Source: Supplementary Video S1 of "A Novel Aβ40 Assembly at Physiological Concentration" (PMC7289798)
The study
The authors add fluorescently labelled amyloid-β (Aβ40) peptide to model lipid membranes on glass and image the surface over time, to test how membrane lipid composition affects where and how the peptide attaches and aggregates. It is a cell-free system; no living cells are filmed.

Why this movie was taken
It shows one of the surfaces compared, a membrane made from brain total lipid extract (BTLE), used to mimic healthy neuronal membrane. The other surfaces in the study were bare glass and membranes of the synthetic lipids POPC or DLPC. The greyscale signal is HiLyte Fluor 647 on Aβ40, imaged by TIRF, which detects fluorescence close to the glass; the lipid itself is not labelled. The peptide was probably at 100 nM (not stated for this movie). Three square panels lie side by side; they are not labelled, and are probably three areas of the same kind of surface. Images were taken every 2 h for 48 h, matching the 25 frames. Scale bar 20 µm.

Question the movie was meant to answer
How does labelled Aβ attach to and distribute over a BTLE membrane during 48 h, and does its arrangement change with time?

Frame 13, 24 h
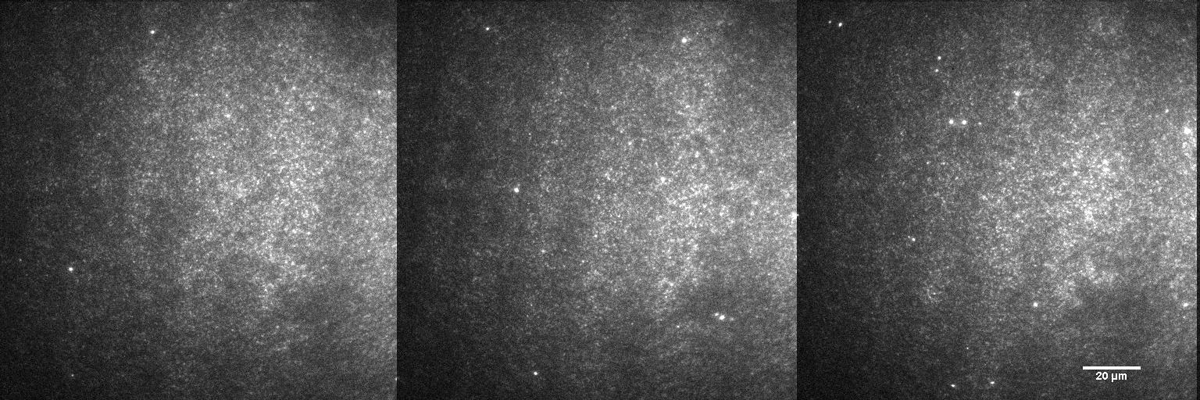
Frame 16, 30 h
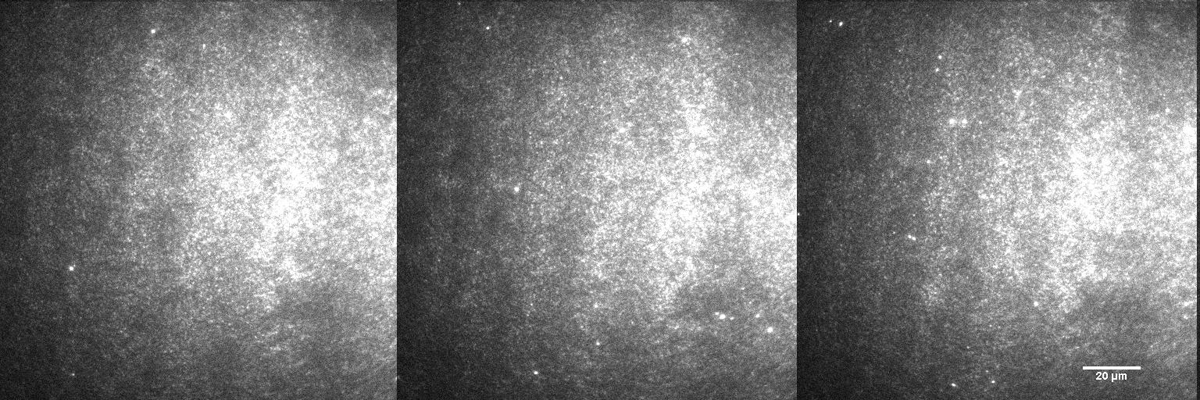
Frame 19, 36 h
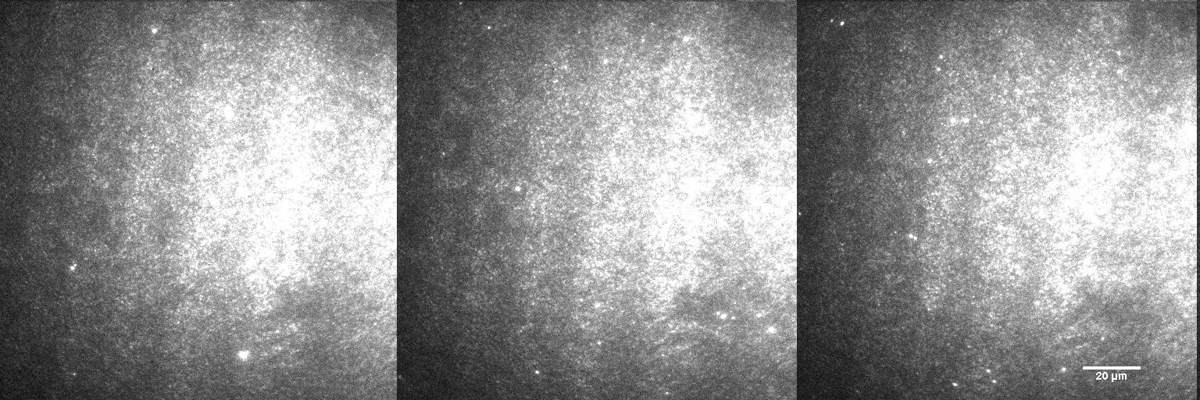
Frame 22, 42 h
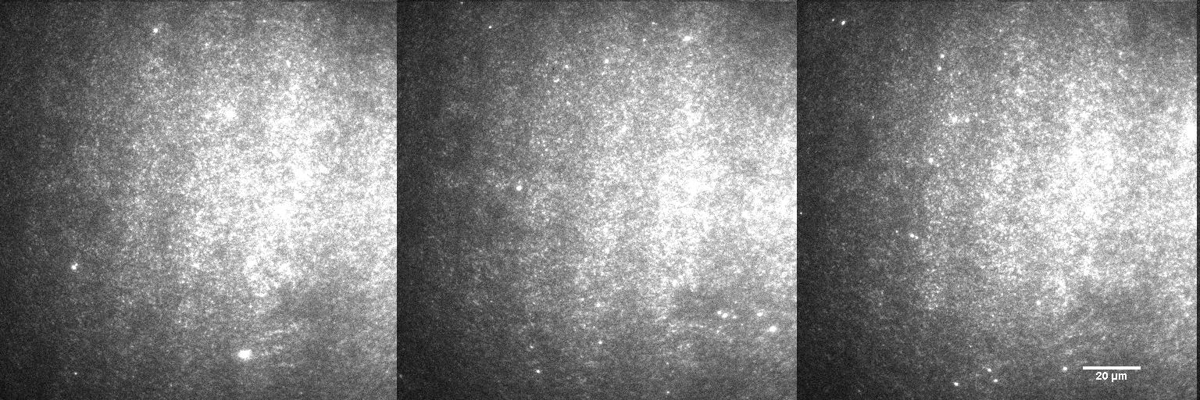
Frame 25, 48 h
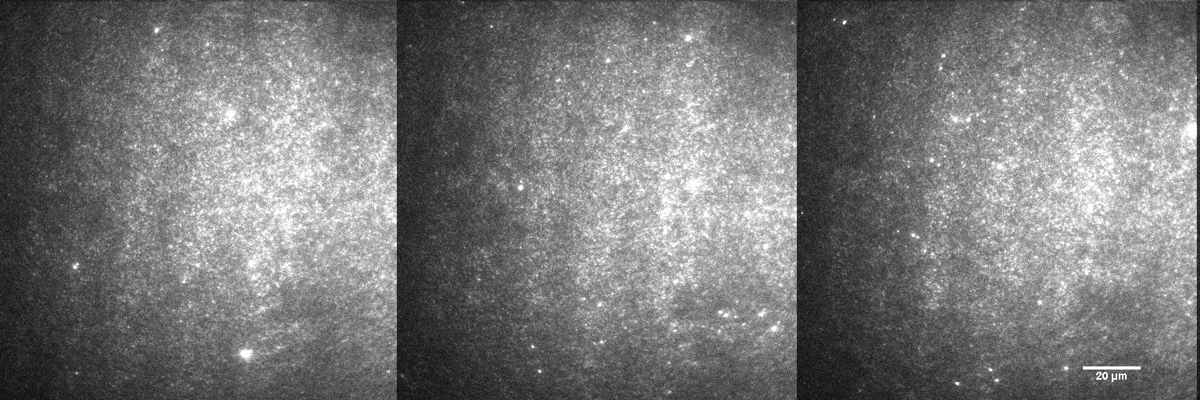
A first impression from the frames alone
The layer loses signal after about 38 h while its fixed grain and many compact sites persist. Frames: unsaturated film is nearly level at 36–38 h, then dims steadily to about 85% of peak by 48 h in all areas, while the grain pattern keeps its place and almost all its contrast. Inference: a smooth, loosely held or free fraction may be leaving while an anchored fraction stays. Depletion of free peptide, capture of peptide by aggregates in solution, or loss of lipid together with peptide could cause this. Bleaching and self-quenching remain possible, because some faint spots dim too.

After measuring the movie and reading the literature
Amyloid film on brain lipid dims after 36 hours
In 3 of 3 areas of one recording, labelled amyloid-β on a brain-lipid surface brightens for about 36 hours and then loses about 16% of its glow by 48 hours, but the recording cannot say whether peptide leaves, its dye fades, or the instrument drifts.

The cause of this dimming was not tested and cannot be from this recording: lipid is unlabelled, free peptide was not measured, and no area was kept dark. What is seen is firm but narrow. In 3 of 3 areas, probably of one well, amyloid-β signal on brain lipid climbs to 36 h, is nearly level from 34 to 38 h, and drops to about 84% of peak by 48 h in unsaturated regions.

The grain belongs to the sample, because it differs between areas while the broad shading is shared. After correcting about 2.5 pixels of drift it correlates 0.51-0.52 with itself after 12 h, against about 0.7 after 2 h: mostly kept, slowly changing. Its amplitude falls to 0.935, 0.980 and 0.951 of peak while the mean falls to about 0.906. Synthetic 10% dimming gave 0.90 and haze removal gave 1.00, so the measure works and the truth lies between. Late focus sharpening does not explain it.

Does a smooth fraction leave an anchored one? Pooled grain matches random loss of particles. But grain did not follow that rule while the film grew, and late grain sits 4-9% above the rising arm at equal brightness in 3 of 3 areas. That leans modestly towards the first reader, or towards grain coarsening with age. The compact sites give no help: of 33 measurable, 21 dim and 17 dim more than their surroundings, a chance split, and 24 were already falling earlier. The brightest are clipped.

Bleaching in proportion to light fits poorly. Regions differing about threefold in brightness lose nearly the same fraction, assuming brightness reflects illumination, although the brightest, partly clipped blocks lose somewhat more. The paper's DLPC control lost about 3.5% in 3 h despite dense sampling. Dye ageing and instrument drift remain: the areas turn over together and two share small wobbles, and a change in TIRF depth is not excluded.

No other movie decides it: 0 usable of 4 opened. The DLPC movie seems rescaled and the cholesterol movie ends at 24 h. The paper describes BTLE as randomly spread oligomers, plots no BTLE time course and does not mention the fall; it reports more binding on DLPC at 36-48 h. Its Fig S5, a slight post-peak fall on DLPC, is the nearest known result. What is new is only a larger, later fall on BTLE. I put true net loss of bound peptide at about 35%. Raw intensities, a laser log and an area imaged once at 48 h would settle it.

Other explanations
1. Dye ageing or quenching with time. Dye-by-dye failure is even and thins at random; uniform quenching predicts too much grain loss. Untested; about 22%.
2. Instrument drift (laser power, TIRF depth, focus). Fits the synchrony. Power loss alone predicts grain 0.898, below all three areas; a change in TIRF depth could cut haze more than grain and is not excluded. Perfect Focus was used. About 25%.
3. Bleaching by imaging light. Predicts about threefold more loss in the brightest quarter than the dimmest; measured log loss is -0.16 to -0.19 in the dimmest and -0.16 to -0.17 in the brightest, and the fit is 2.4-5 times worse than uniform loss in 3 of 3 areas. Shared fringes do not flatten clearly. Fig S5 lost little despite a point every few minutes. Caveats: shading may be partly collection, exposure is not stated, and the brightest, partly clipped blocks lose about 20% against 15-16% mid-range. About 8%.
4. Lipid leaving with peptide. No new holes seen in S1, unlike S2 at 48 h; lipid is unlabelled. About 10%.

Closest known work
Nearest: PMC7289798 (source, opened). Fig S5 shows the same dye and peptide rising then slightly falling on DLPC over 5.3 h. New here: a larger, later fall on BTLE (36-48 h), measured in 3 of 3 areas of one recording, cause unknown.
PMC7695401 (opened, passages): AFM of bilayers from brain extract after 2 h at 8 µM Aβ, with pits (mouse) or fragmentation (naked mole-rat); similar lipid, higher dose, no bound-peptide time course in the passages read.
PMC4726094 (opened, passages): Aβ at 25 µM with gold particles on brain-extract bilayers at 6 and 48 h; aggregates larger at 48 h; no film kinetics in the passages read.
PMC10953358 (abstract only): review of carpeting, detergent and pore effects.
Six searches showed no report of a late fall of bound Aβ on brain lipid.

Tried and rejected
Saturation as cause: rejected, unsaturated blocks fall. Grain as an optical pattern: rejected. Haze loss alone: rejected. Bleaching in proportion to light: disfavoured. Late sharpening of focus as the reason grain is kept: not supported. My earlier statement that compact sites dim at least as much as film: narrowed, 17 of 33 is chance level. My earlier preference for simple random thinning: weakened, since the rising arm does not follow a square-root rule. First spot list discarded for false peaks and selection at the peak. S2 as a control: appears rescaled.

